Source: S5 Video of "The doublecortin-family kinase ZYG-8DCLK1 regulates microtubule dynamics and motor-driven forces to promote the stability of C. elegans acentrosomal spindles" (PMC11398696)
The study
The authors ask what ZYG-8 does in meiotic spindles of C. elegans oocytes, which form without centrosomes. They tag ZYG-8 with a degron so that auxin triggers its rapid degradation, and film oocytes dissected from the worm.

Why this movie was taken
It is the no-auxin control. The oocyte carries degron-tagged ZYG-8 but was dissected into medium with vehicle only, so ZYG-8 should still be present. The worm was fed klp-18 RNAi to deplete KLP-18 (kinesin-12), a motor that sorts microtubules during spindle assembly. Green is GFP::tubulin (microtubules); magenta is mCherry::histone (chromosomes), artificially brightened. ZYG-8 also carries GFP but is not detectable at these settings. Single panel; maximum projection of a stack of 15 planes 1 µm apart. The printed clock runs from 0.0 to 15.0 min over 31 frames, implying about 30 s per frame, although the methods state 20 s. Scale bar 5 µm.

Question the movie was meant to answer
Without KLP-18 but with ZYG-8 present, how do the spindle's shape and size and the chromosomes' positions change over time, if at all?

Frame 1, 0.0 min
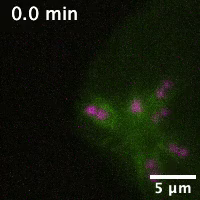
This is a C. elegans oocyte in meiosis I, building a spindle without centrosomes. Normally, microtubules nucleate near the disassembling nuclear envelope. Kinesin-12/KLP-18 and its partners then sort them so that minus ends move outward, gather into several poles and finally merge into two, with the paired homologs (bivalents) aligned between them. Earlier work shows that without KLP-18, minus ends instead collect in one central pole with plus ends radiating outward, so the chromosomes have no opposing pole. ZYG-8, a microtubule-binding doublecortin-family kinase, should still be present here, so the movie tests how this simplified array behaves when ZYG-8 is left intact.

The oocyte already appears to hold a monopolar spindle. Tubulin forms a diffuse central mass with broad extensions reaching toward the chromosomes, as expected for microtubules fanning out from one pole, although microtubule polarity is not visible. Histone marks six separate bodies, matching the six bivalents expected before anaphase I. Most are two-lobed, consistent with homologs still joined, and several point their long axis toward the centre. They sit roughly 3–5.5 µm from it in projection; the nearest one may be displaced mainly in depth. Tubulin also surrounds the outlying bivalent nearest the cell edge, suggesting lateral microtubule contacts along its sides.

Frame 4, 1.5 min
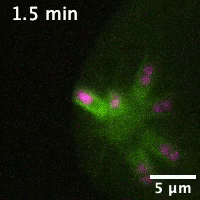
The monopolar array is resolving into separate microtubule bundles, each leading to a bivalent. Tubulin now forms distinct arms from the shared centre to the upper, lower and edge-proximal bivalents, with the strongest arm enclosing the edge-proximal one. This supports lateral bundles running along bivalents, with their long axes roughly radial. Histone also brightens by about half in several bivalents, so better optical view probably explains part of the sharper arms.

The bivalents spread apart: their average distance from their common centre rises from about 3.8 to 4.7 µm in projection. The array also shifts by about 1 µm, but the cell edge beside it shifts nearly as far, so most of this is the oocyte moving, not the spindle approaching the cortex. Plus-end-directed forces or microtubule growth could push the chromosomes outward, with no opposing pole to balance them; in earlier work, bivalents on KLP-18-depleted monopoles first move away from the pole, and kinesin-4-like KLP-19 on the chromosomes supplies a plus-end-directed force [PMC4481507]. Rotation could also contribute, especially for the bivalent facing the cell interior, which shifts outward early.

The edge-proximal bivalent becomes a compact oval, probably because it tilts. Six bodies remain, with no sign of homolog separation.

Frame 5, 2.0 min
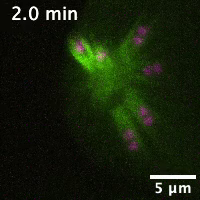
The monopolar array holds together and keeps its chromosomes at roughly the same distance from the shared centre, while its arms swing and become better defined. The six bivalents jump together by about 4.5 µm, and the faint cytoplasmic boundary appears to move with them, so the oocyte probably shifted in the field rather than the spindle migrating.

Without that shift, the bivalents' average distance from their common centre is nearly unchanged (about 4.7 to 4.8 µm in projection), so the earlier spreading has slowed. Most rotate slightly in the same direction, and the two lower arms become more parallel, consistent with the array turning and its arms pivoting.

Around the edge-proximal bivalent, tubulin is again resolved as two strips flanking the chromosome. A similar dim gap was visible there at 0.0–1.0 min, so these are persistent lateral bundles rather than a new split. Its histone drops to less than half in the same step as the field shift, and its neighbour's dims too, so this side probably changed depth. The other four bivalents do not dim and remain two-lobed, with no homolog separation.

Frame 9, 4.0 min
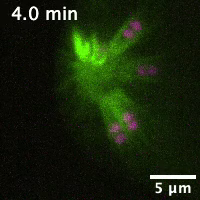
The monopolar array persists but its arms rearrange, as if they can swing around a shared base. The two lower arms converge quickly, bringing their bivalents from about 3.1 to 1.9 µm apart by 3.0 min, then stay side by side. The upper and interior bivalents shift less, and this unequal motion argues against the array simply turning as a rigid unit. Crosslinkers or motors could be zipping the neighbouring bundles together, though tilt may exaggerate the closeness.

Outward spreading has run its course: among the four bivalents that stay visible, the average distance from their common centre peaks near 4.7 µm at 3.0–3.5 min and eases to 4.4 µm by 4.0 min.

At the edge-proximal bivalent, tubulin brightens while histone falls to a trace by 2.5 min and is undetectable by 3.0 min. Its neighbour's histone also becomes faint and intermittent as tubulin forms a cup around its centreward side, open outward. The other four bivalents keep or gain signal, so general bleaching is an unlikely cause. More probably, this side tilted in depth, carrying chromatin out of the imaged stack and bundles into better view, although real microtubule gain could contribute. The missing body is therefore not evidence of chromosome loss, and the four clear bivalents remain two-lobed, without homolog separation.

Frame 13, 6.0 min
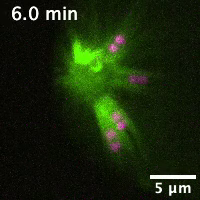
The monopolar array keeps its architecture while neighbouring arms consolidate and the chromosomes begin to move inward. The four visible bivalents' average distance from their common centre falls from about 4.4 to 3.9 µm in projection, reversing the earlier spreading. The upper bivalent contributes most, closing on the shared centre by roughly 1–1.5 µm without visible shortening, so it may be sliding inward or its arm may be tilting.

The two lower arms now look like one thick bundle, brightest on the centreward side of the chromosomes. Histone in these and the other visible bivalents brightens over the same interval, by roughly a quarter to two-thirds. Chromosomes do not gain chromatin now, so a better optical view probably explains much of the tubulin increase, although recruited or more tightly packed microtubules could add to it. The lower bivalents have not come closer (about 1.9 to 2.0 µm apart) but become staggered along this shared track, which fits lateral zipping plus some sliding.

Faint fibres flank the interior bivalent and, like those beside the lower pair, run past the chromosomes, consistent with lateral bundles whose plus ends extend outward.

Tubulin around the two edge-side bivalents merges into a bright clump. The second one's histone, still faintly detectable through 5.5 min, is now lost too, probably in depth. The four clear bivalents show no homolog separation.

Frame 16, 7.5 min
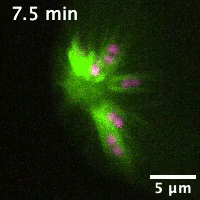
The monopolar array keeps its arms, and the four clear bivalents draw slightly closer together rather than spreading, their average distance from their common centre falling from about 4.0 to 3.6 µm in projection. The upper bivalent and the edge-side tubulin clump move together by about 1 µm toward the lower arm, so the upper bivalent's motion is more likely array turning or tilting than sliding along its bundle. In the lower arm, the two bivalents become more staggered (about 2.2 to 2.8 µm apart), which supports sliding along a shared bundle.

Two tubulin strips now clearly flank the interior bivalent and extend past it, strengthening the evidence for lateral bundles.

Between 7.0 and 7.5 min, one compact histone spot reappears beside the former tubulin cup, probably the second edge-side bivalent seen nearly end-on. Nearby tubulin brightens at the same moment, so a depth change is likelier than sudden polymerization. This supports the earlier conclusion that the chromosome was hidden, not lost. Homologs remain paired in the four clear bivalents.

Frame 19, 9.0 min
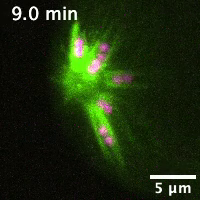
The monopolar array still holds all six bivalents in radial arms, and they keep drawing together: the four bivalents visible throughout go from about 3.6 to 3.2 µm from their common centre in projection.

The edge-proximal bivalent, reduced to a trace at 2.5 min and then lost from view, reappears as an elongated body inside a tapering microtubule arm, with its long axis pointing to the shared centre. Histone is only faint there at 8.0–8.5 min, then brightens sharply by 9.0 min, just as its neighbour changes from a compact spot to a radial oval. Such a fast, paired change probably reflects a tilt or focus shift that brought this side back into the stack. It confirms that neither chromosome was lost, and the arm's apparent lengthening is probably partly optical too.

The lower pair keeps staggering more gradually (about 2.8 to 3.2 µm apart). The inner bivalent nears the shared centre and sits on the bundle's flank, while microtubules line both sides of the outer one and run past it. This favours continued sliding along lateral bundles, though tilt could contribute. The upper bivalent's lobes stay about 1.1 µm apart, and no homologs separate.

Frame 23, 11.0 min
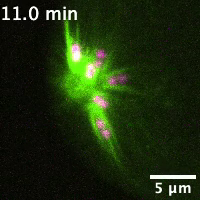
The monopolar array keeps its radial arms while its chromosomes go on gathering inward. All six bivalents shift gradually toward the centre, and their average distance from their common centre falls from about 3.4 to 2.9 µm in projection. The outermost two, edge-proximal and lower, approach from about 10.0 to 8.7 µm.

The longest arms do not clearly retract with them. The edge-proximal bundle still reaches well beyond its chromosome and a second fibre emerges on the other side, while fibres beside the interior bivalent splay outward. The chromosomes are therefore probably sliding inward along lateral bundles; tilt could contribute, although inward motion from opposite sides argues against simple rotation. In earlier work, bivalents on KLP-18-depleted monopoles move outward, oscillate, then move together toward the pole at anaphase, when loss of the ring around each bivalent removes a plus-end force and dynein's minus-end force can win [PMC4481507]. The same sequence may be under way here, but no anaphase marker is imaged.

Tubulin at the centre grows denser while the bivalents' histone signal stays nearly steady, so focus is a weaker explanation than before. The lower pair no longer staggers further (about 3.2 to 2.9 µm apart). The upper bivalent's lobes stay about 1.0–1.1 µm apart, and the other bivalents remain intact, so homologs have not visibly separated.

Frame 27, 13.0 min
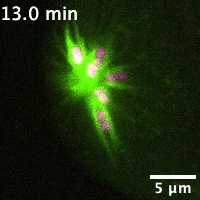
The monopolar array keeps compacting around its shared pole. The bivalents' average distance from their common centre falls gradually from about 2.9 to 2.5 µm in projection, and the outermost two approach from about 8.7 to 7.6 µm. The lower pair moves most, with its spacing only slightly reduced (about 2.9 to 2.7 µm).

At the same time, tubulin at the centre thickens into a dense mass joining the edge-side bundle to the lower arm. The array's footprint shrinks by roughly a tenth while its total tubulin signal does not rise and histone stays steady, which favours existing microtubules being drawn closer together, probably by minus-end clustering, over new polymer or a focus change; saturation at the centre leaves some room for nucleation.

The bright parts of the longest arms also end closer to the centre. The lower arm's bright end comes in by about 1 µm, as far as its outer bivalent does, so arm shortening or tilting now accompanies or replaces the sliding inferred earlier. The two strands beyond that bivalent, already resolved at 9.5 min and less distinct at 11.0 min, stand apart again with a dim gap, so they are lasting lateral bundles. Lobe spacing in the upper and interior bivalents remains about 1.0–1.1 µm, so inward movement proceeds without visible homolog separation.

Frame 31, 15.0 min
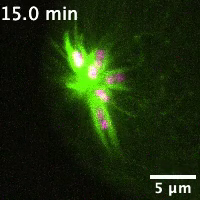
The monopolar array continues to compact, but more slowly, and it ends the movie without a visible second pole. The bivalents' average distance from their common centre eases from about 2.5 to 2.4 µm in projection, and the outermost two approach from about 7.6 to 7.1 µm. The lower pair's spacing barely changes, at about 2.6–2.7 µm.

The tapering end of the edge-proximal arm draws in by roughly 0.2–0.5 µm, about as far as its chromosome does. Chromosome and arm therefore move together here, which fits arm shortening or tilting and gives no separate sign of sliding.

On the side facing away from the interior bivalent, diffuse tubulin sharpens into a pointed bundle carrying no visible chromosome. Faint fibres have fanned out on this side since about 3–4 min, so existing microtubules may be gathering here rather than a new bundle growing. Thin fibres also stand out beside the inner lower bivalent and the edge-proximal arm. Chromosomes therefore may not be needed for bundling around the shared pole, though focus could affect fibre visibility.

All six bivalents remain, and the upper and interior lobes stay about 1.0–1.1 µm apart. With ZYG-8 presumably present, initial spreading thus gave way to gradual compaction, with one pole and no visible homolog separation.

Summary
A C. elegans oocyte sorts microtubules without centrosomes. From other work, losing KLP-18 leaves minus ends gathered at one pole, with plus ends radiating outward. Here, six bivalents surround a diffuse tubulin centre at 0.0 min. Microtubules resolve into radial arms by 1.5–2.0 min, while the bivalents' average distance from their common centre rises from about 3.8 to 4.8 µm in projection; the four that stay visible peak at 3.0–3.5 min. Two neighbouring arms converge by 3.0 min and look like one thick bundle by 6 min. Histone signal from the edge-proximal bivalent fades by 2.5 min, its neighbour's by 6.0 min; both are back by 9.0 min, probably because of tilt or depth.

From about 4 min, chromosomes gather inward without reversal. The four always-visible bivalents go from about 4.7 µm (3.5 min) to 3.2 µm (9.0 min) and 2.2 µm (15.0 min) from their common centre. Inward sliding along lateral bundles probably contributes, as some arms extend beyond their chromosomes; after 11 min, arm shortening or tilting keeps pace with the chromosomes. No second pole appears and homologs stay visibly paired.

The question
The movie answers this partly. The spindle stays monopolar throughout and does not expand steadily: the bivalents spread until about 3.5 min, then move closer together, fastest at about 5–11 min (near 0.3 µm/min) and more slowly at 11–15 min (near 0.1 µm/min). The outermost pair approaches from about 10.0 µm at 9.0 min to 7.1 µm at 15.0 min, and the array's footprint shrinks by about a quarter over the same time. The chromosomes remain on radial arms.

Spreading followed by joint inward motion matches earlier films of KLP-18-depleted oocytes, where the inward phase is anaphase [PMC4481507]. A companion control from this study, lacking the kinesin-5 BMK-1 and described by its authors as in anaphase, compacts faster, within about 5 min. Anaphase is therefore likely but not shown here, since no anaphase marker is imaged and paired lobes stay 1.0–1.1 µm apart.

Tubulin brightens about fivefold by 9.0 min, but histone in the same array brightens about threefold, so much of this gain is optical. After 9.0 min histone is nearly steady and total tubulin does not rise, so the denser centre mainly reflects packing, within the limits of saturation. Projection hides depth, the array tilts, and two bivalents leave detection mid-movie. This is one oocyte, and ZYG-8 presence is inferred from the vehicle treatment. ZYG-8's role requires comparison with auxin-treated oocytes.

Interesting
1. Bivalents move inward although microtubules extend past them (9.0–11.0 min). Poleward force may outweigh outward force, perhaps through dynein, whose partial loss leaves chromosomes farther out on such monopoles [PMC4481507]. Inward motion is fairly certain; sliding is moderately so. Depth-resolved tracking with pole and ring markers could test whether motion starts when rings leave the bivalents. Any dynein test should be partial, because acute dynein loss breaks the monopole itself [PMC8963883].

2. The lower bivalents stagger apart along a shared bundle, from about 1.9 µm at 4.0 min to 3.2 µm at 9.0 min, then settle near 2.6–2.7 µm. Lateral bundles may let neighbouring chromosomes move independently. Confidence is moderate because tilt could contribute. Photoactivated tubulin marks could separate chromosome sliding from movement of the microtubules themselves.

3. A pointed bundle without a visible chromosome sharpens at 13.0–15.0 min, where faint fibres had been present since about 3–4 min. Bundling may not require chromosome attachment, or focus may have revealed an existing bundle. The bundle is clear, its origin uncertain. Faster volumetric imaging with a plus-end marker such as EBP-2 could distinguish new growth from gathering of existing microtubules.

